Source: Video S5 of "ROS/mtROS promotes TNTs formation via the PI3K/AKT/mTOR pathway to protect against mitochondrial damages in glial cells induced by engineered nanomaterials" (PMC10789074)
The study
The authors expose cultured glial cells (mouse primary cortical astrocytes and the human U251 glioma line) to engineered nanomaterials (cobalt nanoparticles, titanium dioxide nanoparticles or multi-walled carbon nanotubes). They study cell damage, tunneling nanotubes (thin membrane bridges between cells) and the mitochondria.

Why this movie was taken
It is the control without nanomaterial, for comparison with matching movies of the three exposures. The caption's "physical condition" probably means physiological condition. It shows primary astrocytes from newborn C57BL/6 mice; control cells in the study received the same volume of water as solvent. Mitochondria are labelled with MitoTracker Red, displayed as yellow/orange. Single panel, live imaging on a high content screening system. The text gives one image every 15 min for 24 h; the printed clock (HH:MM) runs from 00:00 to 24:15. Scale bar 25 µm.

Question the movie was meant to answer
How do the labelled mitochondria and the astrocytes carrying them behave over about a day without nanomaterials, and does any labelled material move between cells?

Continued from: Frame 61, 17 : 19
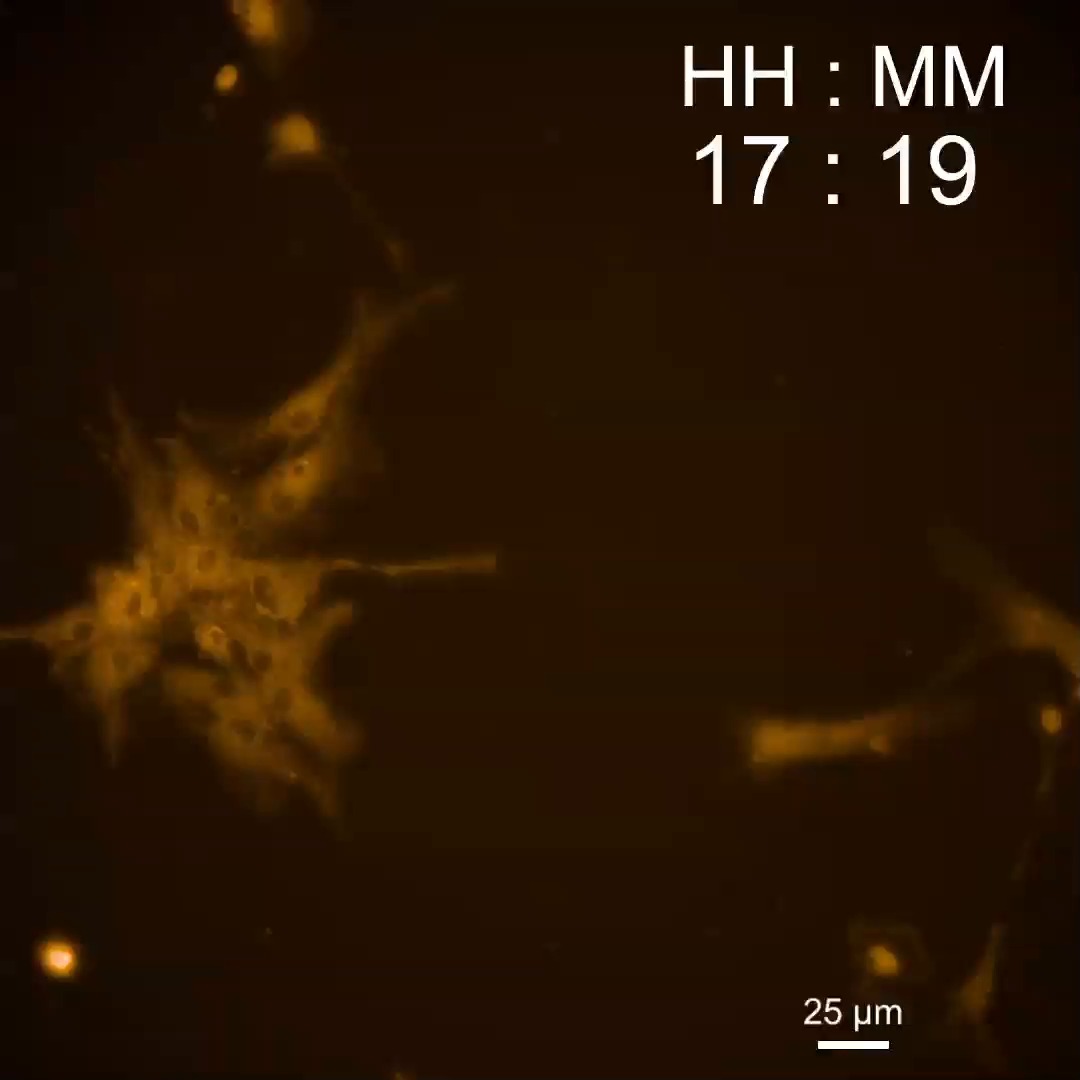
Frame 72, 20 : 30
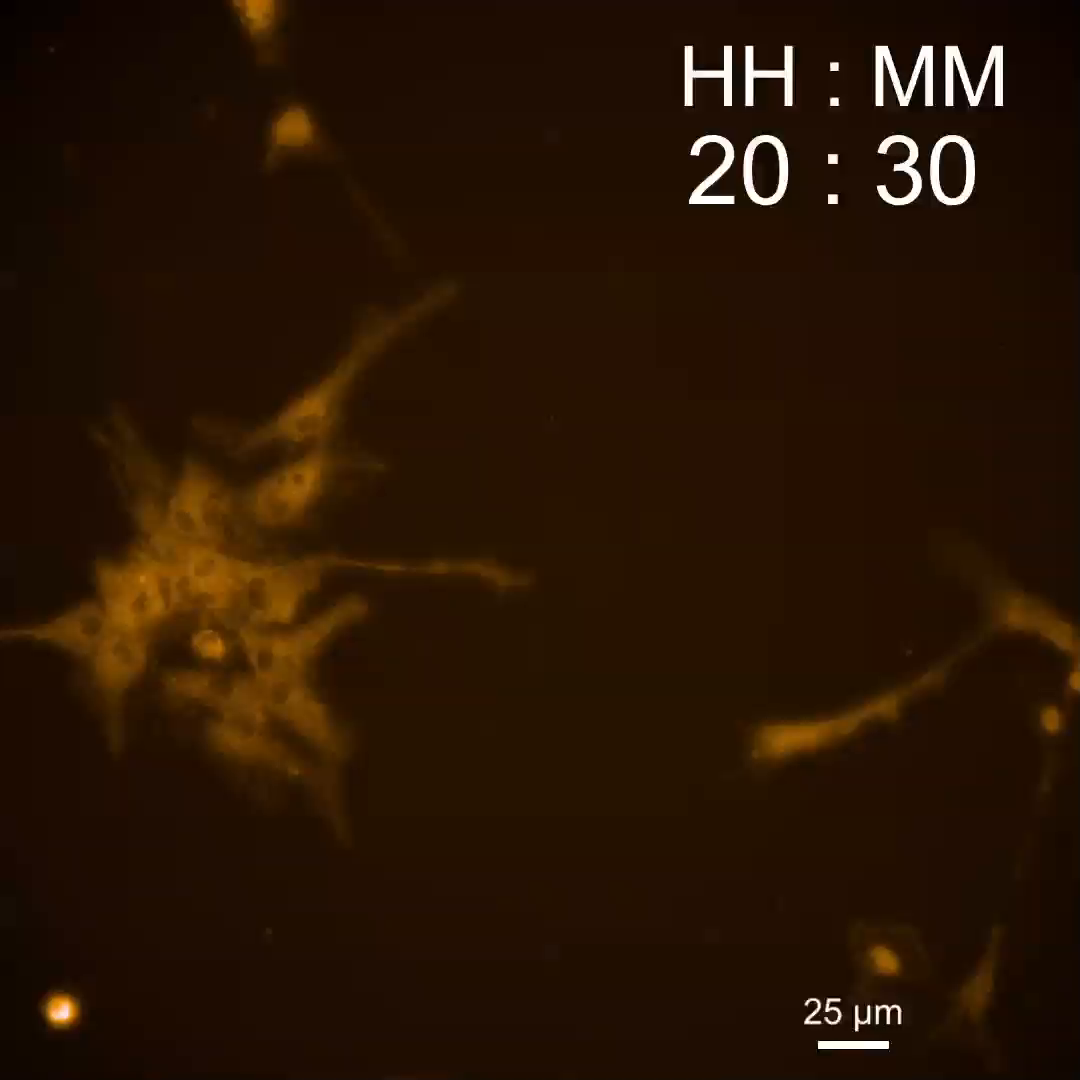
The rounded cell beside the island's central gap stays compact, a bright ring about 11 µm wide around a dark centre. The dark space around it widens by 17:37–18:29, so adhesion loss with cortical contraction has probably reopened the gap. It has been round for more than three hours with no division seen, which is long for normal mitosis; early death or a lasting loss of adhesion fits better.

The lower-left round cell stays bright and undivided for over three hours and shifts about 18 µm away from the island, roughly half of it by 17:54. That too weakens normal mitosis: a loosely attached, possibly dying cell is likelier. Its brightness does not prove intact potential, since MitoTracker can be retained.

The polarised cell draws into a taper, and its thin arm to the neighbour becomes a more even, 4–5 µm bridge. This looks like a stretched arm, too thick for a typical nanotube. The attached bright body does not cross: as the arm narrows around it, it remains as a nub on the flank.

The free-edge arm gains about 14 µm, slowing after 18:29. The drifting body near the upper pair is gone by 17:54; a larger, blurred one passes at 18:29, supporting transport through the medium.

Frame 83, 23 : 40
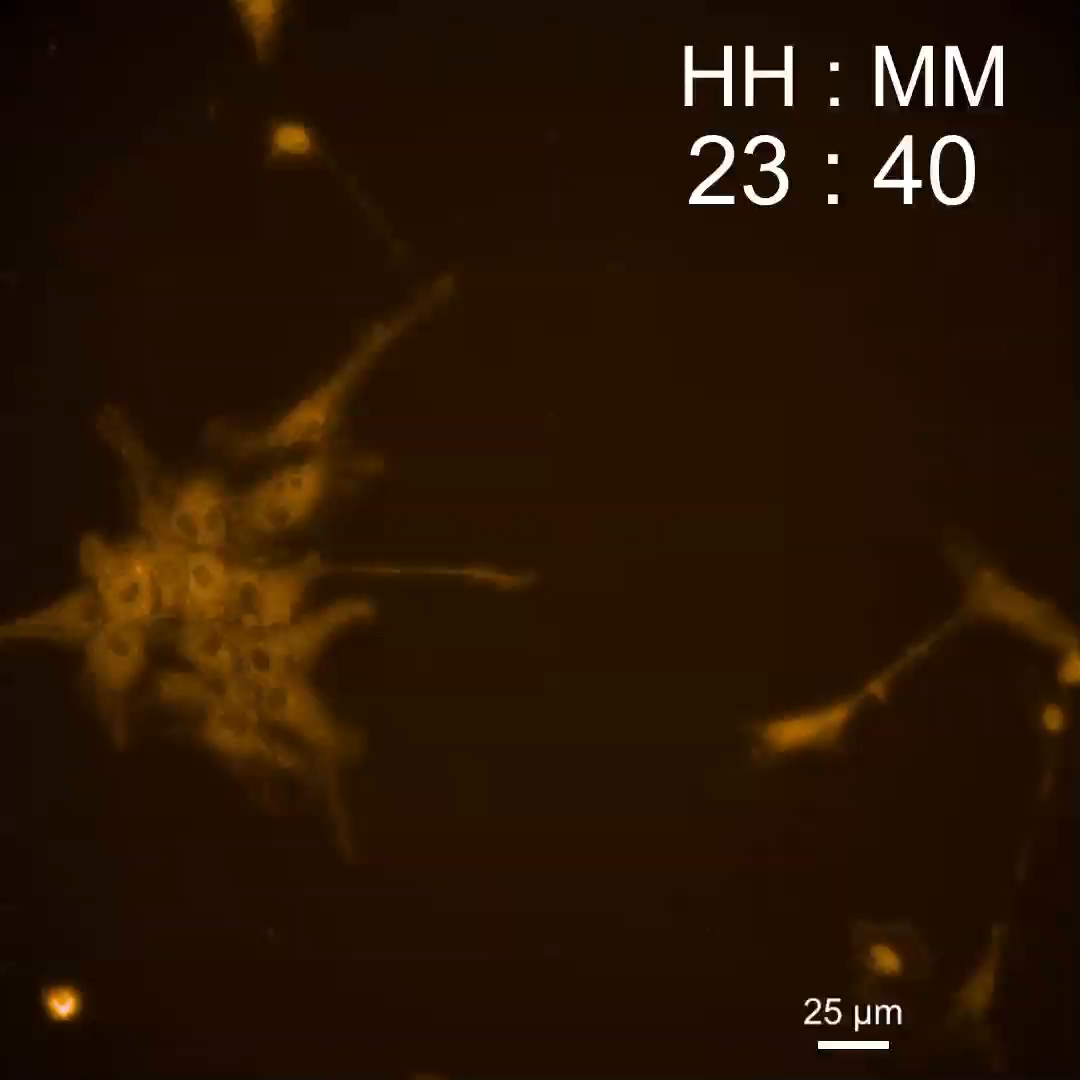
The rounded astrocyte beside the central gap loses its bright ring, mostly between 21:22 and 21:56, and a dimmer, flatter cell with a single visible nucleus occupies the space, with spread neighbours around it. Renewed adhesion and spreading fits best, making early death less likely. It had been round for over four hours, far longer than the roughly one-hour mitosis of HeLa cells (PMC3180452), and I cannot see daughters, so ordinary mitosis is unlikely. Across the island, labelled rings around dark nuclei sharpen, probably through perinuclear mitochondria in flatter cells, though better focus could contribute.

The polarised cell's bridge straightens and thins to about 2–4 µm as the neighbour's junction shifts by roughly 13 µm. It looks stretched under tension. The small nub on it lies where the attached bright body was, so it is probably that same body, with membrane or clustered mitochondria as alternatives; it stays near the polarised cell and does not travel toward the neighbour.

The free-edge arm stops advancing but its shaft narrows, while the island's lower tail gains about 7 µm. The lower-left round cell becomes notched yet remains undivided after six hours, which still favours damage over normal mitosis. The upper small cell's process still makes no resolved contact with the island, and no label visibly crosses.

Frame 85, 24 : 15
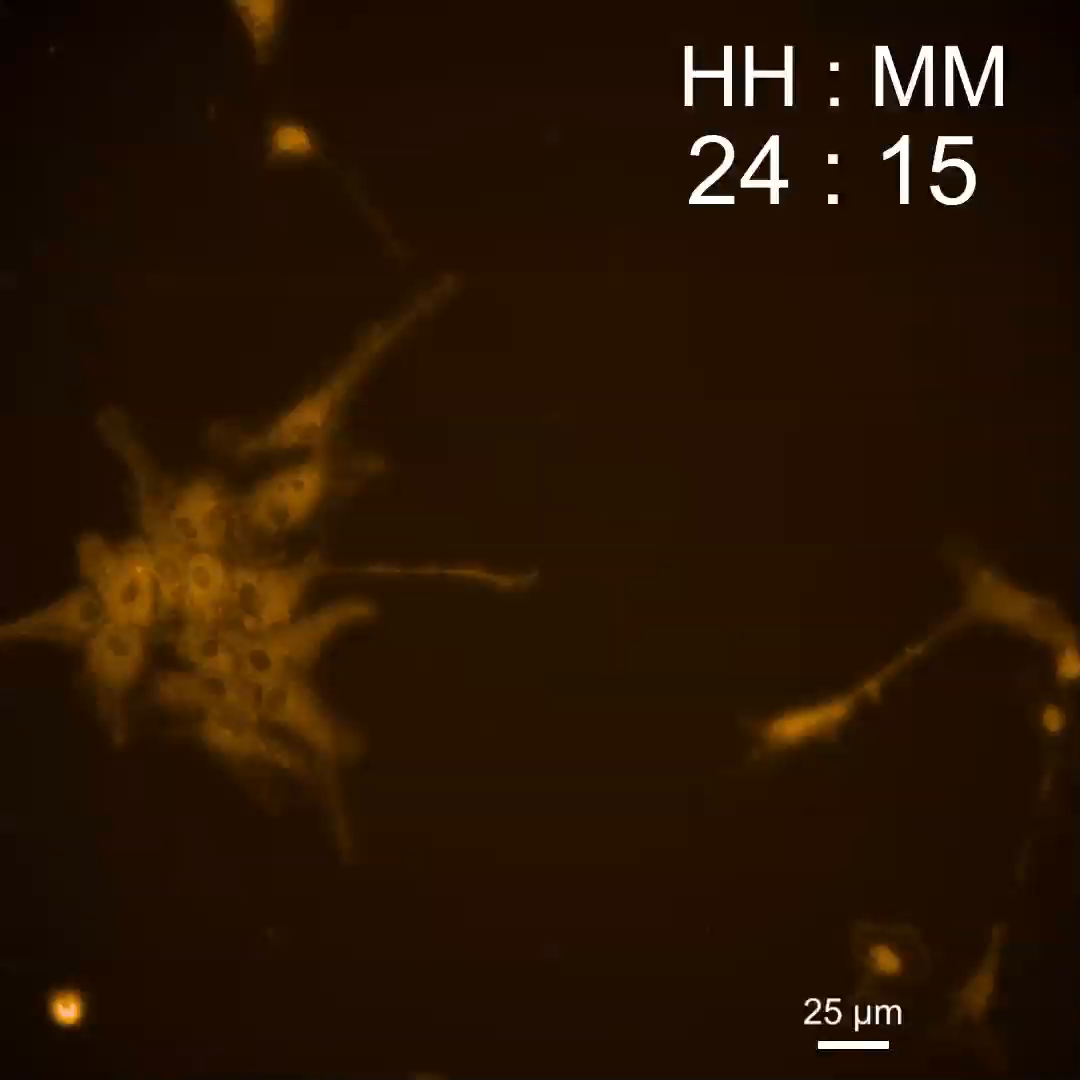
The astrocytes end the day still attached and slowly remodelling, with little change over these 35 minutes. The polarised cell's body narrows further toward its bridge, while the bridge stays continuous and its small nub moves no more than 2 µm. That fits sustained tension, and shows no clear movement of mitochondria along it. The island's free-edge arm holds its length as its end thins, leaving small labelled swellings that could be mitochondria or membrane. Labelled rings still surround several island nuclei. The upper small cell's process stops short of the island's arm, with no resolved contact.

The lower-left round cell shifts about 3 µm and remains undivided, so damage with weak attachment is still likelier than normal mitosis.

Over the day, these control cells protrude, contract and change contacts, but no label is shown passing through a bridge. Because individual mitochondria are not resolved and images are about 17 minutes apart on the clock, small or quick transfers could have been missed.

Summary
Astrocytes hold their shape by balancing substrate adhesion against actomyosin tension, and remodel when that balance shifts. Until about 04:37 they mainly keep their layout, and some clefts in the island open and then reseal. Meanwhile MitoTracker signal falls cell by cell: the larger upper and lower-left cells lose about half by 01:09, the polarised cell about two thirds between 01:27 and 04:37, and the island only about a tenth or less. The upper pair then loses visible contact by about 06:38. From that time, narrow arms extend while broad lamellae withdraw. The lower arm lengthens and then loses about 24 µm within one 17-minute interval (12:08–12:25), as loss of tip adhesion would allow, while a free-edge arm grows at roughly 0.1 µm/min.

Two cells are round by 17:02. The lower-left one contracts into its own front and stays undivided. The one beside the central gap stays round for over four hours, then flattens (21:22–21:56) without visible daughters. The polarised cell narrows and is joined to its neighbour by a strand visible from about 12:59, which is stretched into a bridge that persists to 24:15. By then the island is a tighter cluster with radiating arms and labelled rings around several nuclei.

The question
The movie answers this partly. It shows cell behaviour well: without nanomaterial, most astrocytes remain attached and active for a day, but they narrow, extend arms and sometimes round up (04:37, 14:09, 24:15). Similar narrowing appears in the matching cobalt and titanium dioxide movies, so it is not specific to exposure. Mitochondria are seen only as pooled signal, concentrated near nuclei at 00:00 and forming dim rings around several nuclei at 24:15. Fading cannot by itself be read as loss of membrane potential.

No label visibly passes through a bridge. One bright body reaches the polarised cell by 09:14, probably through the medium, where other labelled bodies drift by (06:56–07:30, 12:25, 17:02); uptake is unproven. Unresolved mitochondria and intervals of about 17 minutes mean that small or quick transfers could be missed.

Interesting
1. Astrocytes lose MitoTracker signal at different times and by different amounts (01:09, 02:53, 04:37). Bleaching alone or a shared focus change would not do this; in the companion DiD recording of the same field, vesicles are sharp while the signal falls. Dye escape or depolarisation could. MitoTracker Red CMXRos, if that was the form used, can stay bound after potential is lost (PMC11083894) and can itself sensitise mitochondria to light (PMC6009383). I am confident of the unequal loss, not its cause. Fewer exposures and a reversible potential dye such as TMRM would test it.

2. A bridge forms by thinning of an existing contact as the polarised cell contracts (01:09, 14:09, 24:15). Nanotubes are thought to form by protrusion or by cells moving apart (PMC13237313). I am fairly sure of the stretching, but at 2–4 µm it is thick for a nanotube. Membrane and actin/tubulin labelling, with a photoactivatable dye, would test its structure and continuity.

3. A bright body on the polarised cell travels about 20 µm inward at roughly 0.1 µm/min (10:58–14:09), then probably persists as the nub on the bridge (20:30–24:15). It may be a fragment carried by cortical flow or arm shortening, and could pass for mitochondrial transfer. Confidence is moderate for the movement and low for uptake. Mixing differently labelled cells, with confocal imaging and a surface-quenching dye, would test origin and uptake.

